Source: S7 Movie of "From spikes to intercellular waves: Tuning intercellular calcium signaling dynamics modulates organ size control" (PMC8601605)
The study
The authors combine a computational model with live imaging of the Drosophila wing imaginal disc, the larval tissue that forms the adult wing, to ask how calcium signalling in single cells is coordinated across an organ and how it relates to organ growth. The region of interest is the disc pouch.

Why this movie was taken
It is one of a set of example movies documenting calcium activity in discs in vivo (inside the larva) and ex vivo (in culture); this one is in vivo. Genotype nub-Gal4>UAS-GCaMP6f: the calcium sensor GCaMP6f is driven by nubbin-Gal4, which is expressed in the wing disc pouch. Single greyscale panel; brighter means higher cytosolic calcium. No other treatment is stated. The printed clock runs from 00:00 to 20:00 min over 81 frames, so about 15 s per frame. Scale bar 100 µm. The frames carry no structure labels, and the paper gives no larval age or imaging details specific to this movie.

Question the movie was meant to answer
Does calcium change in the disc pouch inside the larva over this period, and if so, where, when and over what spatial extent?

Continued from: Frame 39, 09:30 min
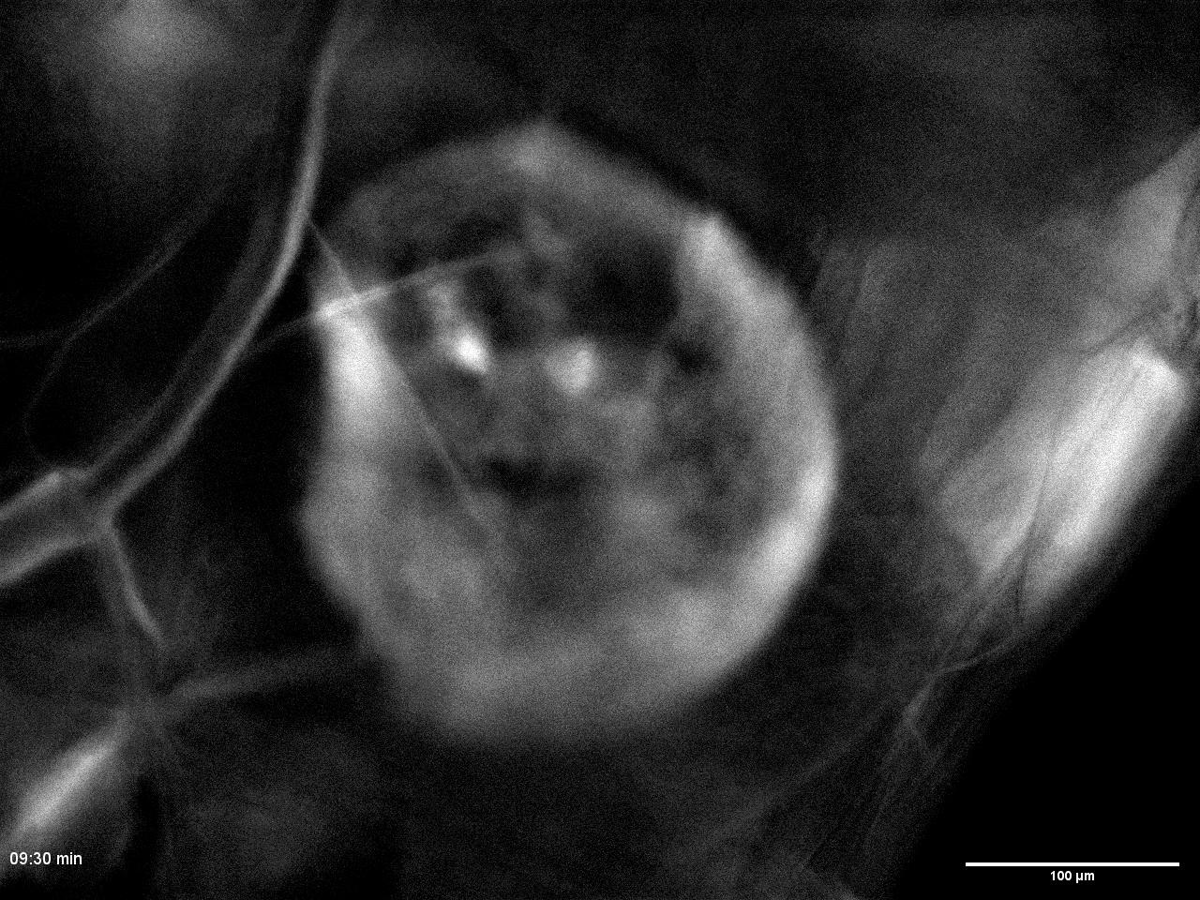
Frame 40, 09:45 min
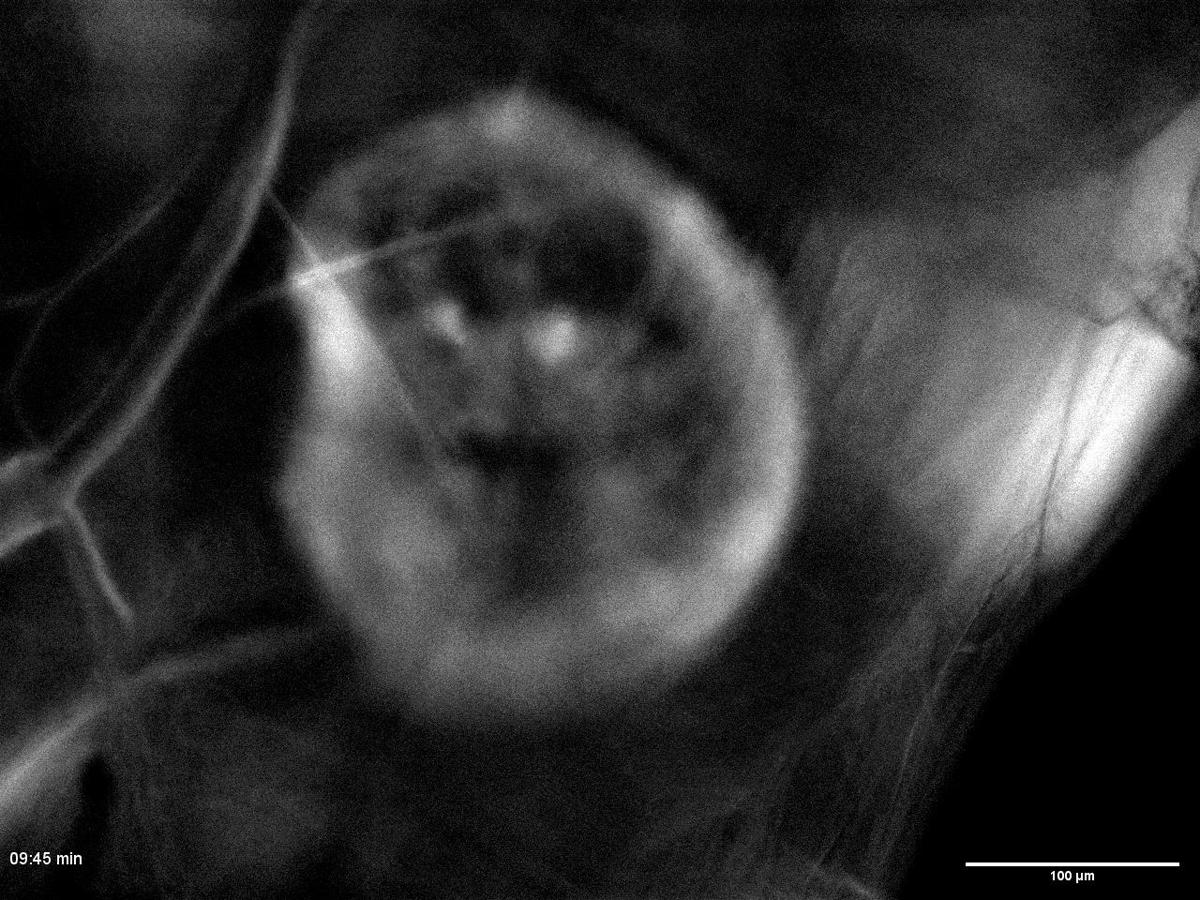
The last-recruited pouch cells, near the tracheal branch, are probably already losing calcium, while the deeper group holds its level. The larva moved the disc and nearby trachea together by roughly 15 to 20 µm, but the two groups kept their spacing of about 50 µm, so the same cells can be followed. GCaMP6f in the branch-side group falls clearly within 15 s, whereas the deeper group stays about as bright. A general loss of focus would be expected to dim both, so SERCA clearance overtaking release in one group is the likelier reading, although a local tilt could contribute. No cells beyond this group brighten, which suggests the relay noted at 09:30 has stalled.

The body-wall tissue brightens and its fine lines sharpen as it shifts differently from the disc, probably because muscle contraction brought it into focus. The disc rim also smooths beside it, which fits tilting. Neither is evidence of pouch signalling.

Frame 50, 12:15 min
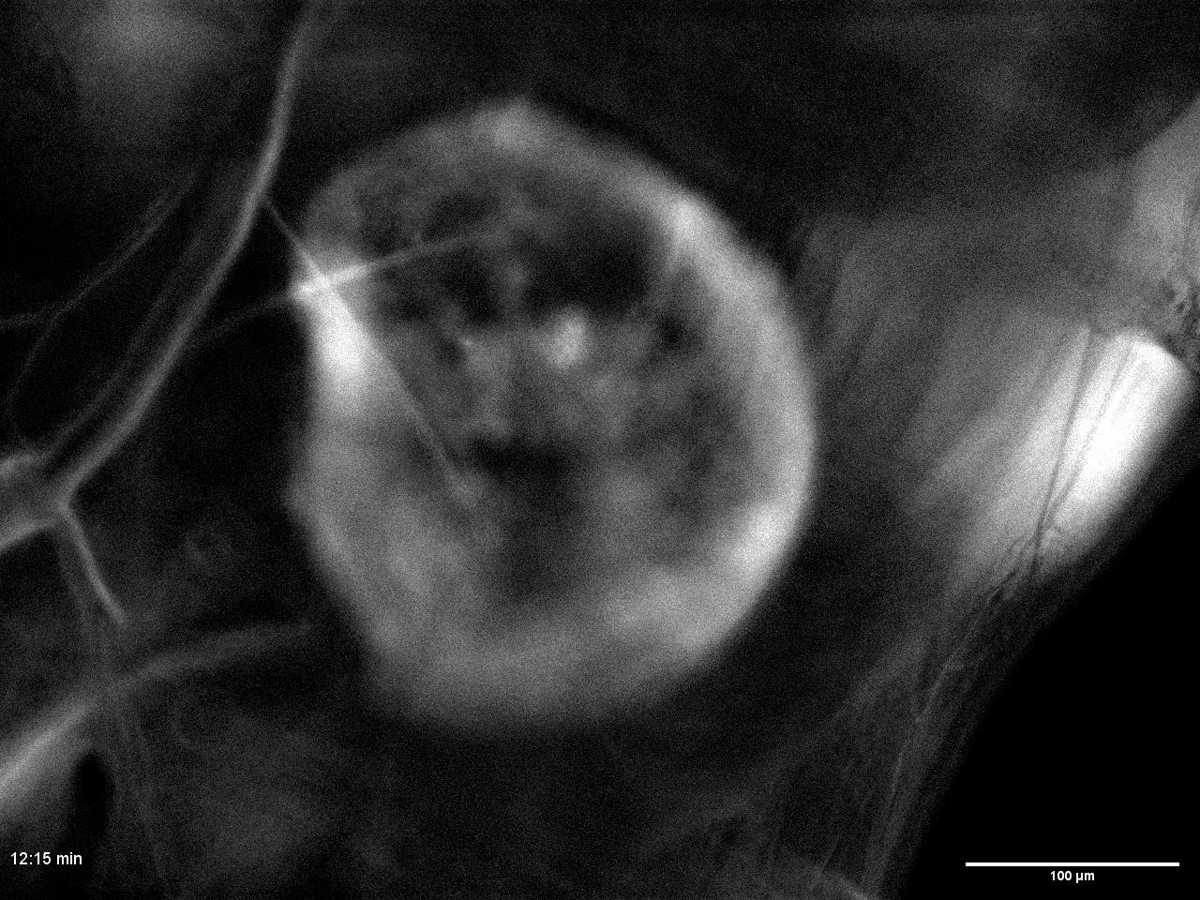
The pouch cells have finished the relay and returned to near-resting calcium, except for the deeper group. Near the tracheal branch, the last-recruited cells fade by 10:15 and do not recover. What remains beside them is the small bright point seen there since before the wave, so it is not a remnant of their response. The disc lies close to its 09:45 position again at 12:15, yet the cells stay dim, so SERCA clearance after release stopped is likelier than lost focus. The regional response therefore lasted roughly seven minutes from its first specks.

The deeper group, in the same place as the original patch's core, stays bright, though slightly weaker than at 09:45. It dips at 10:45 and again from 11:15 to 11:45, then recovers by 12:15. The surrounding pouch dims and recovers with it, and a thin line across its far half sharpens during the later dip, so both dips are probably optical. These cells may be releasing calcium repeatedly, clearing it slowly or simply holding more sensor.

No neighbours are recruited and no second wave starts, which would fit refractory IP3 receptors or too little IP3. A larval movement that shifted the disc by about 15 µm at 10:00 was followed by no visible response.

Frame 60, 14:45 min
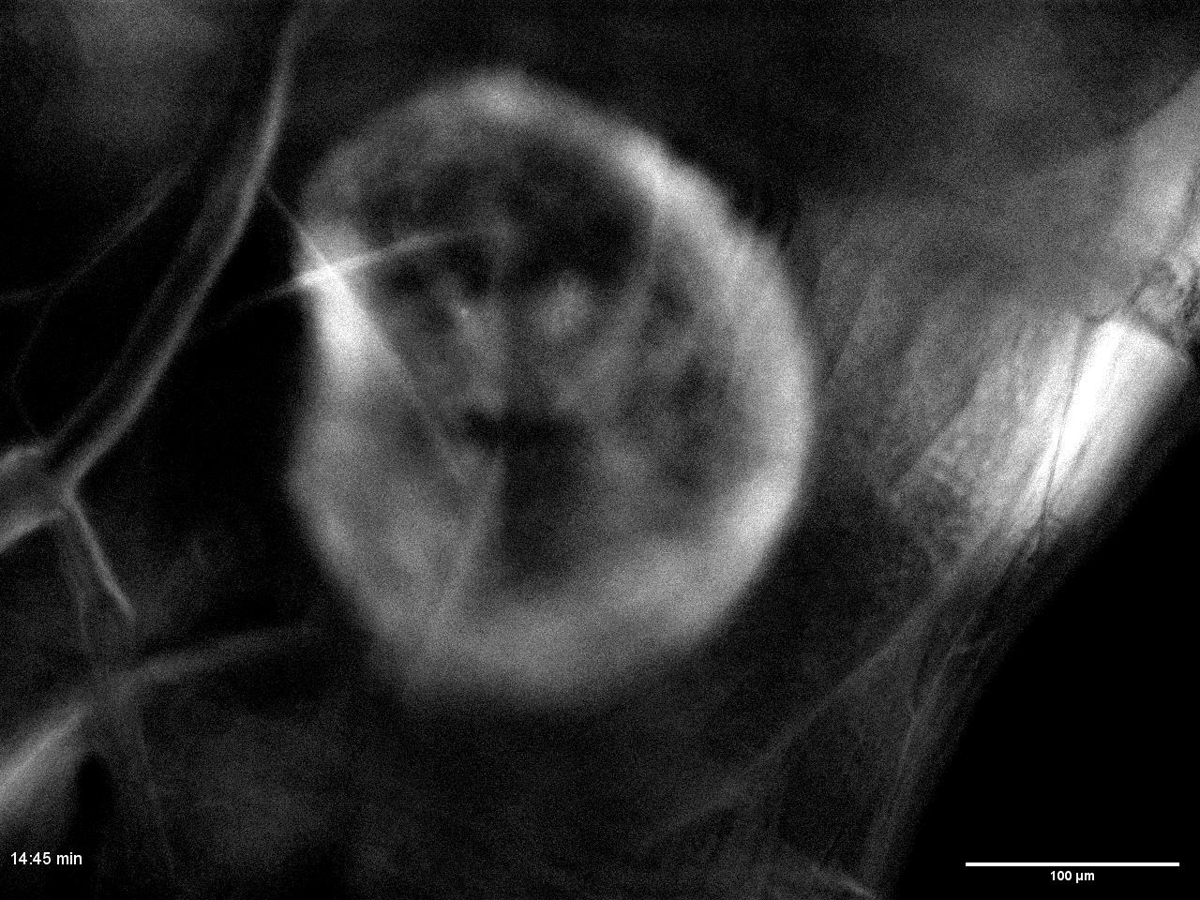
The pouch cells stay quiet, and the deeper group keeps standing out from its surroundings while the larva's movements change how brightly it appears. Its GCaMP6f signal is weaker at 13:00 and 13:30 and remains faint and diffuse at 14:45, but the tissue around it is dimmer too. Thin lines across the pouch, probably creases or fine tracheal branches, sharpen at 13:00 and from 14:00 as the focal plane changes, and soften at 13:30. A slow calcium decline, with SERCA clearance slightly outpacing residual release, may be mixed in, but these views do not match 12:15 closely enough to show it. Persistent release, slow clearance and locally stacked sensor all remain open.

Cells recruited by the earlier wave have not fired again, and no new territory lights up, consistent with IP3 staying below the level needed to restart the relay or with receptors still refractory.

The body-wall tissue shifts between streaked and granular as larval movement brings different layers into focus. This repeated deformation still triggers no visible pouch response.

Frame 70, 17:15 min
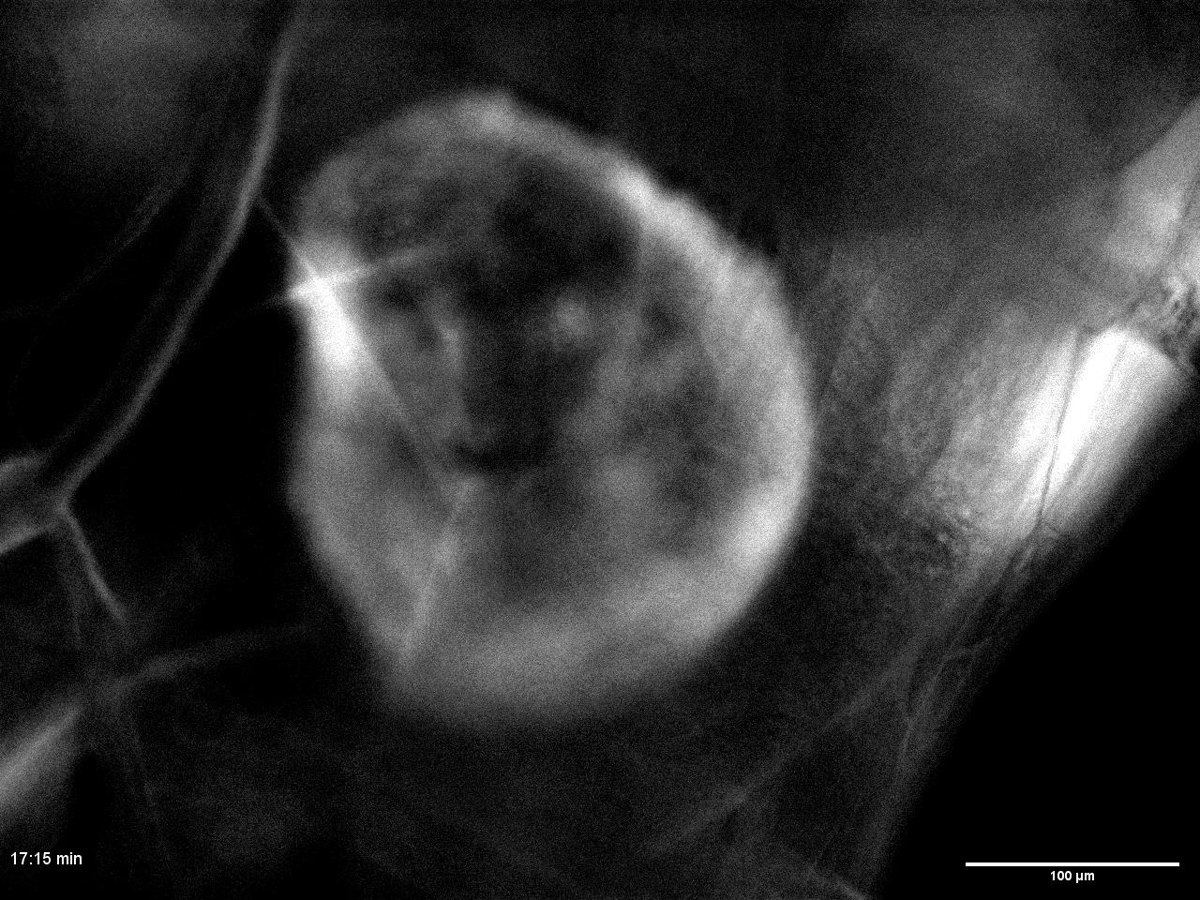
The pouch cells stay at rest, and the larva's repeated movements account for most of what changes. The disc shifts between two postures. At 16:00 and 16:30 the deeper group looks brighter and the far-half lines soften, while the body-wall tissue appears streaked. At 15:30 and 17:15 the group is dimmer, a dark central strip opens and those lines sharpen, while the wall looks granular. The tissue around the group brightens and dims with it. This coupling points to contraction tilting or refocusing the tissue, rather than cells firing.

At 16:30 the deeper group is brighter than at 14:45, so its cells show no steady recovery toward rest. Steady low-level release, slow clearance or locally stacked sensor remain possible.

Beside the tracheal branch only the pinpoint persists, with no renewed spread. Cells of the earlier wave have now gone about seven minutes without visibly firing again. In cultured discs, waves recur only about every 14 min (PMC4980486), so a silence of this length cannot separate refractory IP3 receptors from IP3 staying below threshold.

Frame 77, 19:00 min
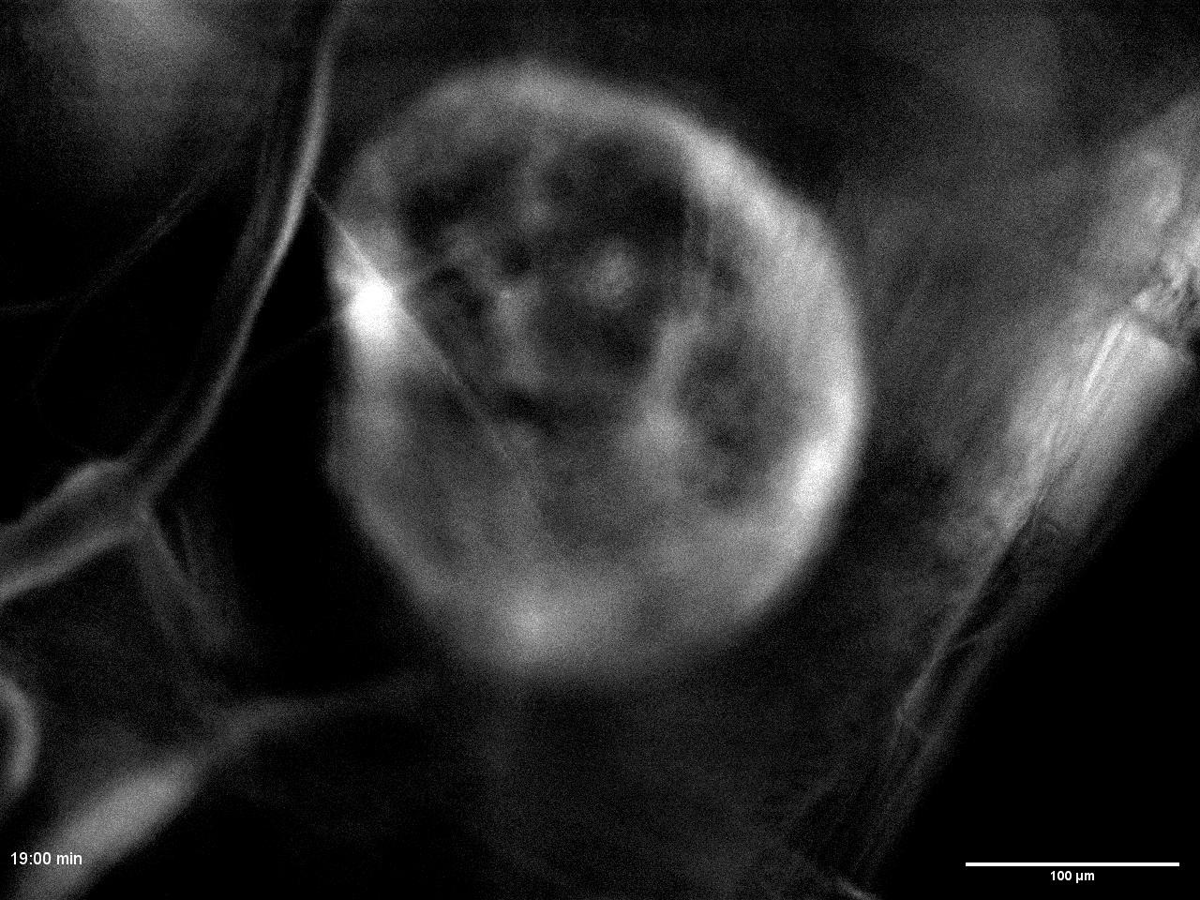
The pouch cells remain quiet, and the larva supplies the only large change. Until 18:45 the deeper group stays moderately bright and the pinpoint near the tracheal branch only flickers, without recruiting neighbours. By 19:00, within 15 s, the disc has moved about 25 µm away from the tracheal side, the nearby tracheal junction has moved further, and the body-wall tissue has narrowed and dimmed. A strong body-wall contraction probably pushed and tilted the loosely suspended organs.

The pouch's brighter outer rim, a spot on its far margin and the sharper folds inside all appear with that shift. The far margin also brightened during similar shifts at 05:30 and 10:00, so restacked or refocused tissue explains these better than calcium release. A stretch-triggered rise cannot be excluded from a single frame.

The deeper group travels with the disc and keeps roughly its 50 µm spacing from the pinpoint, so these are probably the same cells, still bright. The cells of the earlier wave have now been quiet for nearly nine minutes, leaving one regional response so far and no pouch-wide wave.

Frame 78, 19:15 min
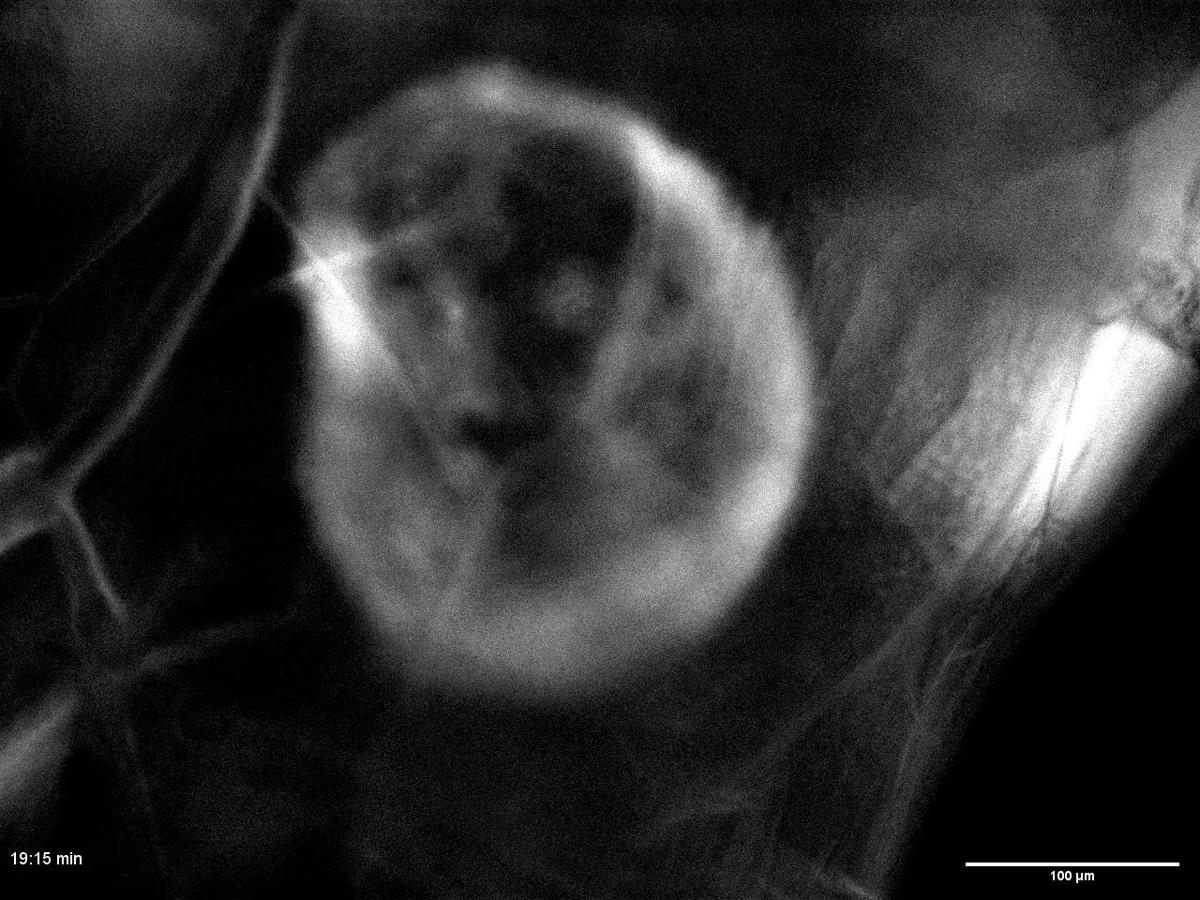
The larva's body wall is probably relaxing or rebounding, and the pouch swings back with it without starting a new calcium response. Within 15 s the disc returns about 15 to 25 µm toward the tracheal side and the nearby tracheal junction moves further, while the body-wall tissue spreads into a broad sheet with fine lines and sharp edges, probably muscle layers returning to focus.

The spot on the pouch's far margin has gone, and the rim facing the body wall has dimmed. Cells in the earlier wave stayed bright for two minutes or more, so this quick reversal with posture favours the optical reading of 19:00; a brief stretch-triggered spike is not strictly excluded. Brightness on the branch-side flank now stretches along the rim where two fine branches cross, which also fits tilting.

The deeper group remains, faint and ring-like, and keeps its roughly 50 µm spacing from the pinpoint, with no recruited neighbours. This strong deformation has started no immediate relay. In other work, waves followed mechanical stress only after a delay (PMC4980486), so 15 s is too short to rule out a later response.

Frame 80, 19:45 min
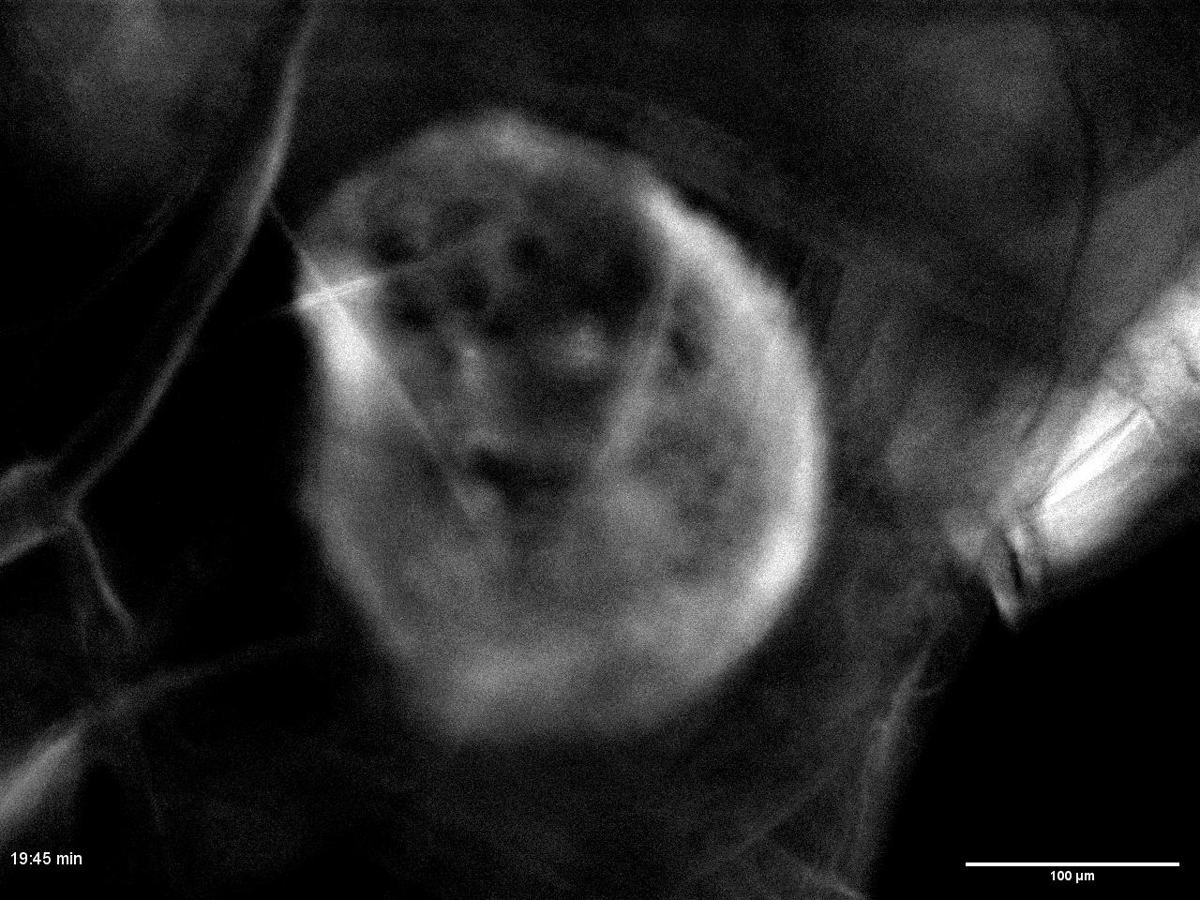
The larva's body wall is contracting again, and the pouch is carried along without a visible new calcium response. The wall tissue narrows by 19:30, then swings and puckers into tight creases at one end by 19:45, as expected if shortening muscle buckles it. The disc moves roughly 10 µm toward the wall, then about 20 µm along it, while the nearby tracheae shift by different amounts.

Pouch cells along the rim facing the wall look brighter from 19:30. The same rim brightened at 19:00 and dimmed at 19:15 as the wall moved, and no front advances inward, so tilting is likelier than calcium release, though a stretch-induced rise is not excluded. Dark gaps that sharpen near the tracheal branch are probably folds coming into focus.

The deeper group still stands out, about 50 µm from the pinpoint, with no recruited neighbours. The earlier wave's cells have been quiet for over nine minutes. The movement at 10:00 was followed by a long silence, so such movement does not always start a wave here; those since 19:00 are too recent to judge, and the only wave seen itself followed earlier contractions.

